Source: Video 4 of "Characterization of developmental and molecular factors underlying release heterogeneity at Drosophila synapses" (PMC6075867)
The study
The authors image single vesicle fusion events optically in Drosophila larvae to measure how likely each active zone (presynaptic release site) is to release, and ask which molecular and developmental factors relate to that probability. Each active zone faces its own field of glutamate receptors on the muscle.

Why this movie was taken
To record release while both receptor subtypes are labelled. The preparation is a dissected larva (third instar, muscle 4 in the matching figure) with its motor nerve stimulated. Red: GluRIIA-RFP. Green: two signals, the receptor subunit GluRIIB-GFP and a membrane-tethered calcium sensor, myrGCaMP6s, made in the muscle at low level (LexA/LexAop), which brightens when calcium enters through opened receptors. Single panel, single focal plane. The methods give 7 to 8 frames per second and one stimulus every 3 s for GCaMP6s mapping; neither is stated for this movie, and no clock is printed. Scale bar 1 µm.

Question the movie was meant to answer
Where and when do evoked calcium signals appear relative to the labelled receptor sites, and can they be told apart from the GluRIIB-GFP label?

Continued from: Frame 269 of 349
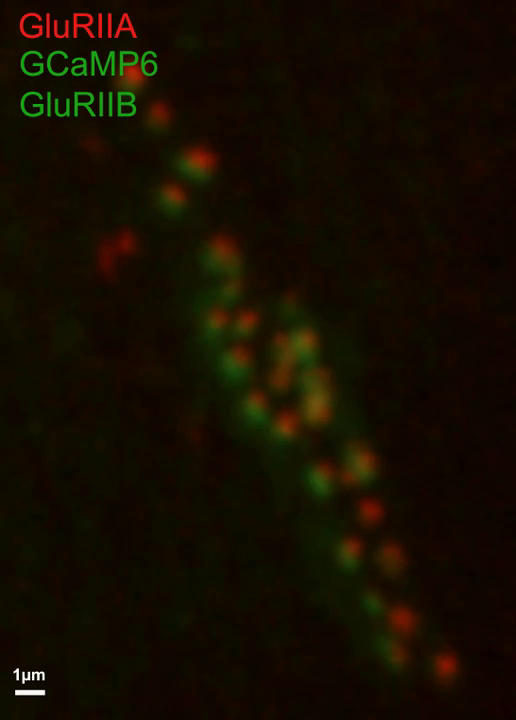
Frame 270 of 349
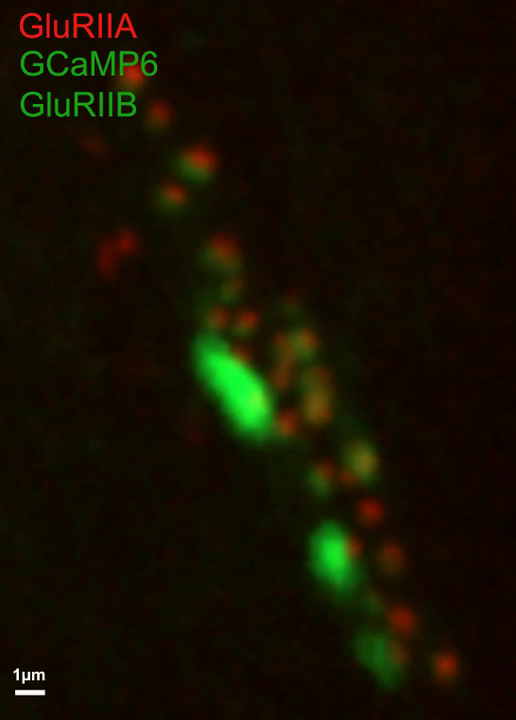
A nerve impulse has probably triggered release again, and the muscle takes up most calcium along the outer flank of the ringed bouton nearest the GluRIIA-dominated pair. In one step, myrGCaMP6s fills a patch there about 4 by 1.6 µm, far larger than this flank's small rises at frames 41 and 153; the opposite flank, bright at 213, is silent. The patch spans at least two GluRIIA-labelled fields, so neighbouring active zones probably released together and their signals merged, though spread from one strong site remains possible. A second patch, about 1.6 by 2.4 µm, and a weaker one appear at two lower-string fields, and a small rise covers the field just below the bouton that responded at frame 93. The terminal site and upper fields stay silent.

The two largest calcium patches lie outward of the GluRIIA spots, by about 0.7 µm at the lower-string site. That exceeds the GluRIIB–GluRIIA offset of about 0.25 µm, so misregistration alone is unlikely; calcium probably spreads into membrane folds outside the bouton.

This onset comes 57 frames, or 14 images, after the last, one image short of the earlier rhythm, so an image was probably dropped or imaging was not locked to the stimulus.

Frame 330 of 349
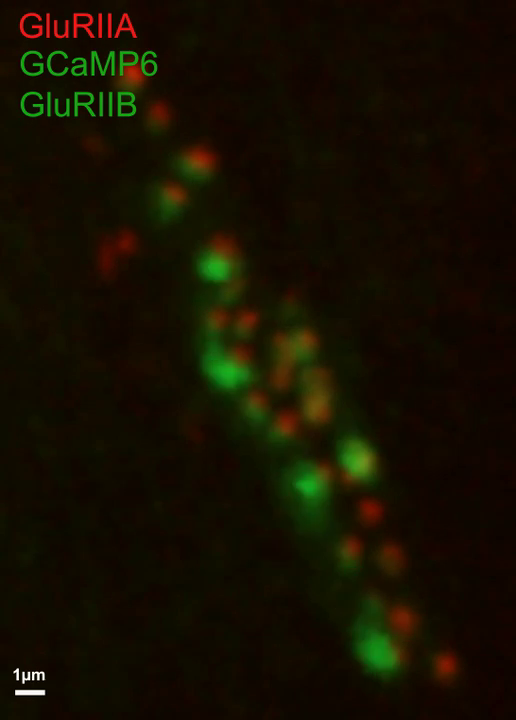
A new round of release has probably occurred, because the muscle now takes up calcium at a different set of sites. By frame 330 myrGCaMP6s is bright at an upper field, at two fields facing each other just below the ringed bouton, and at the lowest patch beside the string. The upper field and the left-hand one of the facing pair were at baseline at frame 270; the right-hand one and the lowest patch were weakly active then and are brighter now. The upper field that dominated at frame 93, a different one, shows only a faint rise. The lower-string field that was bright at 270 is now back to its receptor label, and the terminal site stays silent. This changing participation fits probabilistic release.

On the bouton flank, calcium fills only the upper part, about 1.7 µm across, while the lower field stands uncovered. That supports separate release sites merging in the 4-µm patch, though partial clearance could look similar.

Frames 270 to 329 repeat one image, so the clearance of that response went unseen. The hold lasts 60 frames, as long as one stimulus interval in this movie, so frame 330 may belong to the next stimulus, but the true gap cannot be read.

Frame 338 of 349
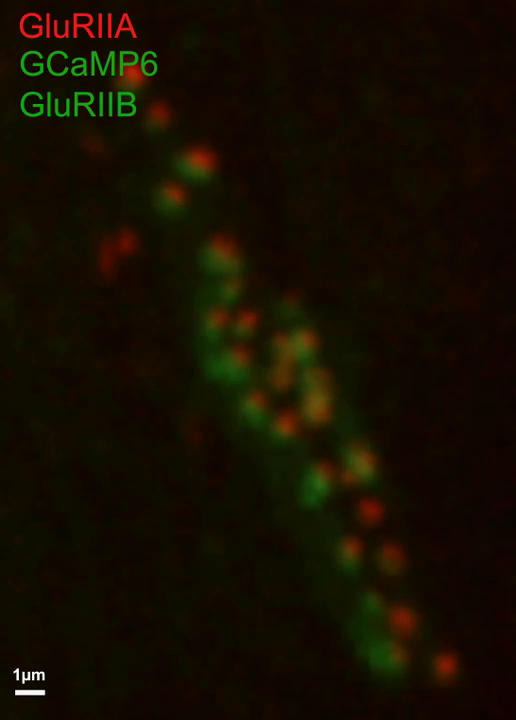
The muscle is clearing this response in two steps, at rates that differ between sites. Between frames 333 and 334, myrGCaMP6s at the upper field falls almost to the receptor label and the right-hand field below the ringed bouton loses about half its signal, while the bouton flank, the left-hand field and the lowest patch stay bright. The lowest patch dims without shrinking, so calcium is probably evening out through the folded membrane. Between frames 337 and 338 these three fall too, leaving haze at the lowest patch and the flank and, at the left-hand field, a small remnant; the right-hand field is almost back to its label. Larger calcium loads and local fold geometry could explain the lag; pumps, diffusion and slow GCaMP6s unbinding probably set the decline.

The right-hand calcium signal largely overlapped GluRIIA, whereas most others lay beside it, so the outward spread I suggested at frame 270 isn't general. Clearing again uncovers receptor spots with GluRIIB-channel signal in their old places. No new site responds.

Fourfold repetition has returned, shifted by one frame, consistent with editing or dropped images earlier in the file.

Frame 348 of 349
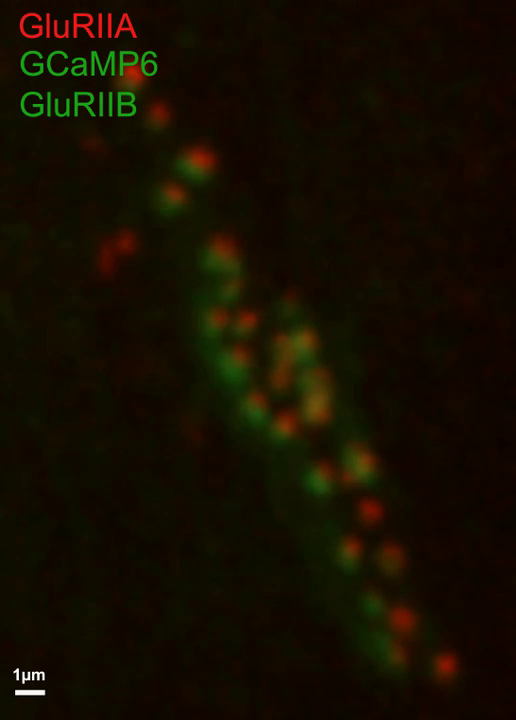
The muscle clears most of the calcium left from this response, and no site releases again. Between frames 341 and 343 the myrGCaMP6s remnant at the left-hand field below the ringed bouton drops to a compact GluRIIB-channel spot along the lower edge of its GluRIIA spot. The bouton flank contracts in the same way. The lowest patch fades to haze and dims further by frame 346, with a weak trace still beside its field at frame 348. It was also among the brightest at frame 330, so a larger load, with slow GCaMP6s unbinding, is the probable reason it finishes last.

The GluRIIB-channel spots have not visibly moved, and the terminal site is almost purely GluRIIA. The GluRIIA layer looks the same throughout and is probably one still, so it marks where the fields are but cannot show that they stayed. Across the movie, calcium signals recur at changing subsets of sites, on or within about 1 µm of labelled fields. Time separates them from GluRIIB-GFP: calcium rises and fades, while receptor label persists. A single frame cannot make that distinction, and too few responses are visible to rank sites by release probability.

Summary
Each active zone of the motor axon faces its own field of glutamate receptors. Glutamate from fused vesicles opens those receptors, and the calcium that enters the muscle brightens myrGCaMP6s. The movie shows six rounds of local calcium entry: at frame 41 (probably already under way), 93, 153, 213, 270 and 330. Several separated sites brightened together each time, so nerve impulses probably triggered them, although no stimulus is marked.

The participating sites changed. An upper field took up much calcium at 93, a merged band along the lower string lit up at 213, and at 270 one flank of the ringed bouton dominated. The opposite flank had responded at 41, 93 and 213. Where recovery could be followed, signal returned to about resting level within roughly 8 to 24 frames. Pumps, diffusion and sensor unbinding probably set that decline. GluRIIB-channel spots stayed in place; the GluRIIA layer is probably one still image and cannot show this. Real times are uncertain: each image is shown about four times, and frames 1 to 40 and 270 to 329 are held stills.

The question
The movie answers this partly. Where: evoked-looking calcium patches, usually 1.5 to 3 µm wide, arise on or within about 1 µm of labelled fields, at changing subsets (frames 97, 217, 270, 330). When: they appear in abrupt, synchronous steps, 60 frames apart from 93 to 213 and 57 to 270, with no comparable rise in the images between once each response has faded. Without a clock or stimulus marker, latency cannot be measured.

Calcium can be told from GluRIIB-GFP by time and breadth: patches at frames 97 and 226 vanish by 149 and 269, while compact spots persist through 348. The separation fails in single frames or where fading calcium overlaps a spot, and a resting-sensor contribution to spots cannot be excluded.

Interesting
1. A lower-string site appears in five of the six responses (41, 93, 153, 213, 270) but not at 330, whereas the upper fields responded strongly only once each, different ones at 93 and 330. This could mean a high release probability. My confidence is moderate, because neighbours may merge and responses are few. Test: map hundreds of stimuli, then stain Bruchpilot and calcium channels at the same sites.

2. That site's calcium repeatedly centres 0.7 to 0.9 µm beside its nearest GluRIIA spot (153, 161, 226); channel misregistration explains only about 0.25 µm. The rest could reflect spread through membrane folds, since calcium diffuses postsynaptically here (PMC8752601), or an out-of-focus active zone. I am confident of the offset, not its cause. Test: fast volumetric imaging with Bruchpilot and GluRIIC labels.

3. Several GluRIIA-dominated fields, the isolated pair and those across the lower string, gave no clear response of their own in any round. Yet the terminal site, equally GluRIIA-dominated, responded strongly at 213 and faintly at 41 and 153, so receptor mix alone does not silence a site. The silent fields may belong to another axon or face young active zones, since older sites are known to release more (PMC12660176). My confidence is low. Test: label the Ib and Is axons and time-stamp synapses, then compare subtype ratio and age with release frequency.

